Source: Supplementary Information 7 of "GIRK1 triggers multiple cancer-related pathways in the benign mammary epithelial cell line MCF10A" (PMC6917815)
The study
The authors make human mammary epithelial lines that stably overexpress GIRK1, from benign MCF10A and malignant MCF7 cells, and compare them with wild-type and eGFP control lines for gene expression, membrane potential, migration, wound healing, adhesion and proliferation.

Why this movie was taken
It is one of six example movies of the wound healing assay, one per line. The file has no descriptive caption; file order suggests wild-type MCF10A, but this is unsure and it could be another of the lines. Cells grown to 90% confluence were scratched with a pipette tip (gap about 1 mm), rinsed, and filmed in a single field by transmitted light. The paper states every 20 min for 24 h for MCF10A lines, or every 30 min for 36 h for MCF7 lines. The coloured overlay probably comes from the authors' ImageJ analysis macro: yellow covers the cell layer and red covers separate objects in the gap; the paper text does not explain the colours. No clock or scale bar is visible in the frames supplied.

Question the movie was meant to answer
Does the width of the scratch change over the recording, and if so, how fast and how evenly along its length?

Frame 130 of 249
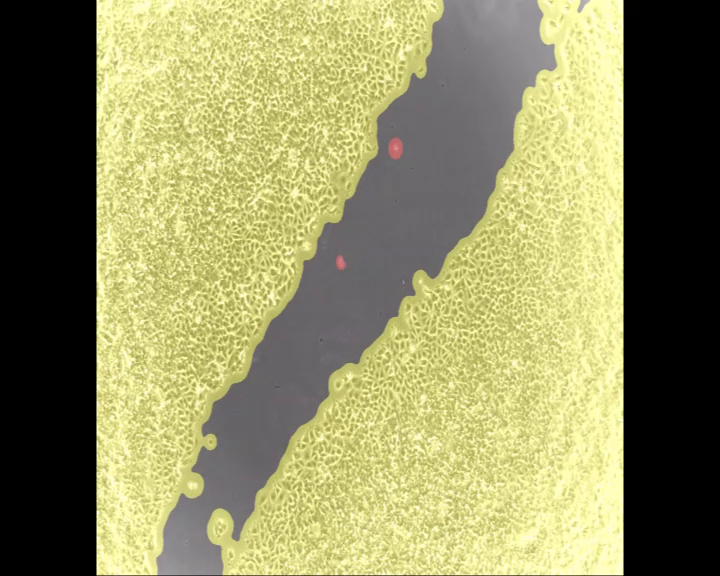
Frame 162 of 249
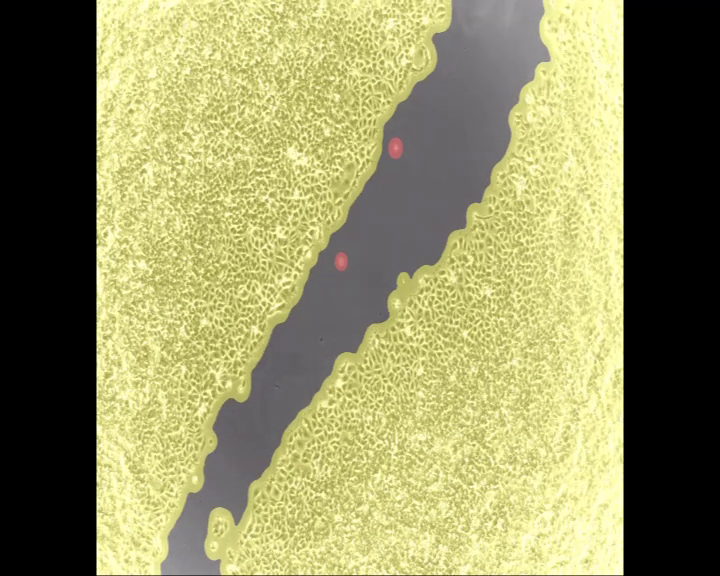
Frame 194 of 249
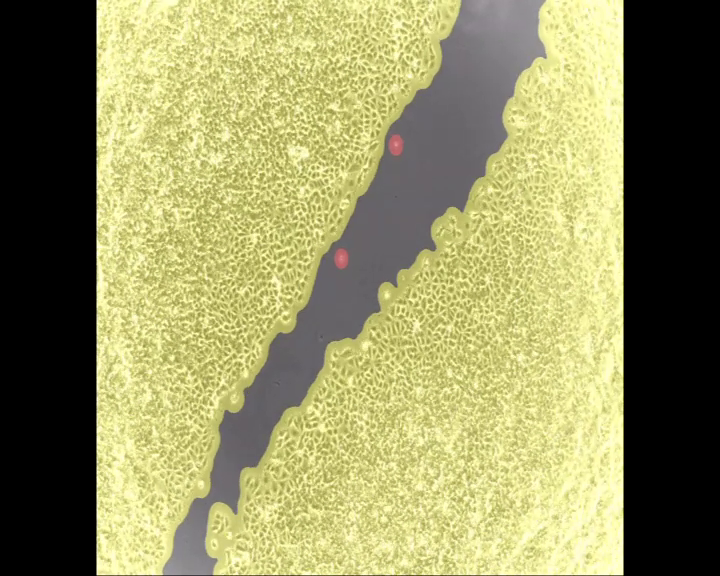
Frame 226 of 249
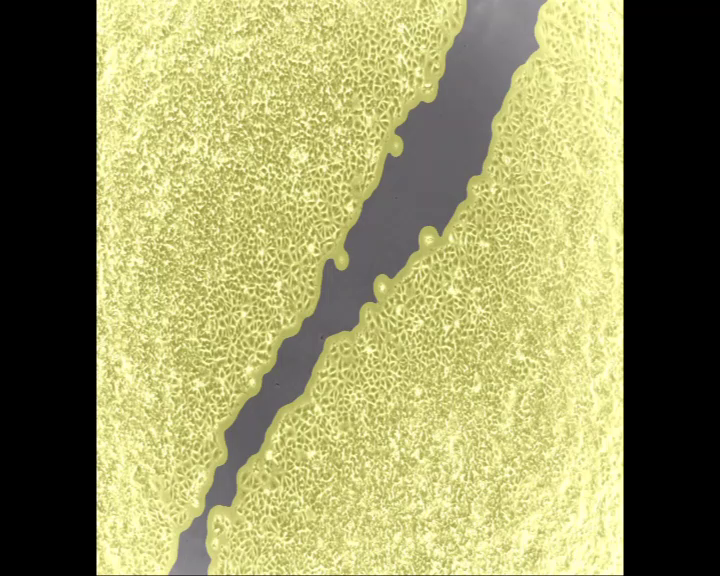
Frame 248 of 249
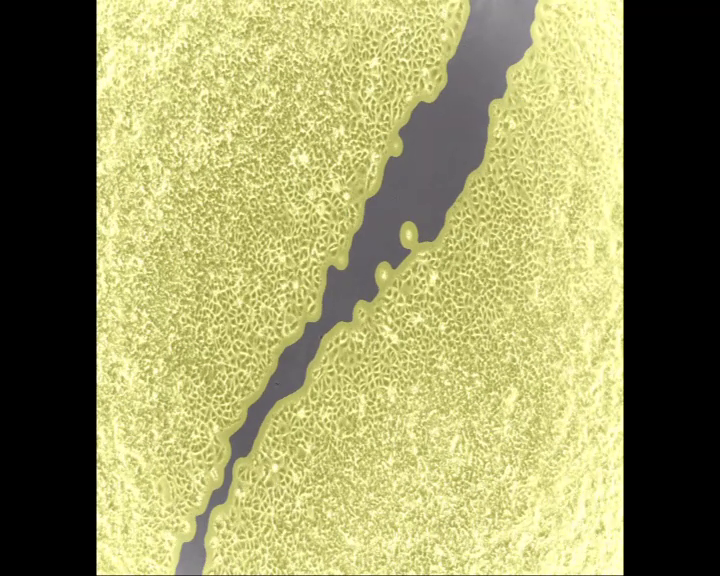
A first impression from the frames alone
A lobe on the left front travels along the wound axis instead of across it. Seen: between about frames 149 and 191 the lobe's tip shifts steadily down the wound, with little or no gain toward the opposite sheet. A bright body at or beside the tip continues the same way in frames 194-205, and the margin is smooth by 212. The notes described a lobe with a slowly filling recess, then a separate sliding body; these may be one event. Inference: edge cells there may be pulling parallel to the margin, or the sheet may be shearing tangentially. Such motion would carry cells without closing the gap and would be missed by a width measurement. Alternatively, the recess may fill from above so that only the outline appears to travel.

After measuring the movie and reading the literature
One edge cell slides along the wound margin
In one scratch wound, one cell at the tip of a bump on the edge of the cell sheet moves along the edge rather than across the gap while a notch beside it closes, then rounds up and is lost in the margin; the cells behind it mostly advance straight ahead.

What cannot be tested here comes first: transmitted light does not show whether the cell crawls or is pulled, nor how it ends. The claim rests on one cell in one wound.

On the left margin of this closing scratch wound, a blunt bump hangs over a notch. The first reader saw its tip move down the wound rather than across it, followed by a bright body. Both are there, and they are one event.

The file contains about 70 real images. With jitter removed, the bump first grew outward, then stopped. Over twelve intervals (frames 151-197) its tip moved 1.93 px per image along the margin and 0.03 across, while the margin on either side advanced about 0.7 and 1.3. The yellow outline is a filter halo made by the authors' macro, so I looked inside it. One elongated cell sits at the tip and moves with it, 2.08 px per image along and 0.09 across. Nine tracker settings and six pixel-shape factors leave this unchanged. The kymograph streak continues into the rounded body, so it is neither outline alone nor loose debris.

Shear of the whole sheet is not supported. Of 18 windows along the left margin, only the one holding this cell moves more along than across at 16 px depth; at 30 px none does, and none did before the event. Four other shallow windows do show some parallel drift, equal to their forward motion, so a little of this is ordinary. Nor does the cell close the notch alone: the notch floor also rose, 0.66 px per image, and its area fell from about 1400 to 520 px2, which an area measure would count.

The cell stays round for about five images and is lost in the margin. Division, death or extrusion cannot be told apart.

One other wound could be tested, since MOESM11 and MOESM13 show the same one. A lobe there also travels along the margin, but many rows move with it. So it repeats the moving lobe, not the lone cell.

The source paper measures covered area and does not mention this. Known work explains much: convex edges halt until concave neighbours catch up (PMC4510701), and MCF7 cells at sharp convex corners are slow (PMC4831833). Closure rate and packing suggest this movie is MCF7, not wild-type MCF10A (inference). What remains is the path of one tip cell along the edge: real, modest, and possibly chance wandering.

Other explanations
1. Only the outline travels; the notch fills from above or below. Against: the cell moves with the tip. For: the notch floor rises 0.66 px/image, so part of the filling is forward advance. As sole cause: 0.06.
2. Multi-row tangential shear. Against: 0 of 18 windows at 30 px depth move along the margin. For: it does happen in MOESM11. Here: 0.05.
3. Loose debris or a dead cell sliding. Against: starts as an elongated cell joined to the lobe, moves steadily, while gap debris stays fixed. For the track 0.05; for death or extrusion in the last five images about 0.35, untested.
4. Drift, pixel shape or tracker bias. Against: tested directly. 0.01.
5. A cell drawn passively by edge tension rather than crawling: not separable in transmitted light, 0.4.
6. Chance wandering of one edge cell, unrelated to the notch: cannot be excluded with one event, 0.35. Rivals 5 and 6 concern cause, not whether the cell moved, and can overlap with the main reading.

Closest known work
Nearest: PMC4510701 (Ravasio 2015; opened by passages): convex protrusions stay halted until neighbouring concave regions catch up; concave edges carry cables and forces parallel to the edge; also in model wounds. Same: our convex tip gains 0.03 px/image outward while the notch closes. Different: MDCK; the passages I read describe edge speed, actin and forces, not a tip cell travelling along the edge. Left as possibly new: only that one tip cell's path, n = 1.
PMC4831833 (passages): MCF7 cells at sharp convex vertices move slower; single-cell tracks shown; MCF7 had no edge actin cable and few vortices. No parallel/normal split in the passages. The missing cable weakens a purse-string account if this movie is MCF7.
PMC12527913 (passages): crawling at convex, purse-string at concave edges; no tip-cell sliding in the passages read.
PMC4799373 (abstract opening only): fibroblasts migrate tangentially along a 3D wound edge; other cell type and setting.
PMC7996888 (opened by keyword): tracking in scratch assays; no match for parallel, tangential or perpendicular.
PMC6110746 (abstract opening only): followers select leader cells at the wound margin.

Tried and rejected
First drift estimate by intensity centroid was noisy (debris y correlation 0.37), replaced by template matching (0.94). The mean advance of 1.20 px/image in a check is inflated by registration failure after u54; a check gives 0.99. The first cell track used a search bias in the direction of motion; rerun with zero and opposite bias, same answer. Bump-height maps show other sloping streaks on both main margins; no cell in them was tracked, so the event rate is unknown. The automatic step finder for the MOESM11 lobe jumped between features, so lobe speed there (about 10-13 px/image by eye) is rough. In MOESM11, parallel speed after subtracting debris drift (which jumps -4 to +6 px per image) is 4-8 px/image in most windows at 22-45 px depth around the lobe and 0.4-3.6 at 80-120 px; standard errors are up to 2.5 and the shallowest value beside the lobe at one position is only 1.4.

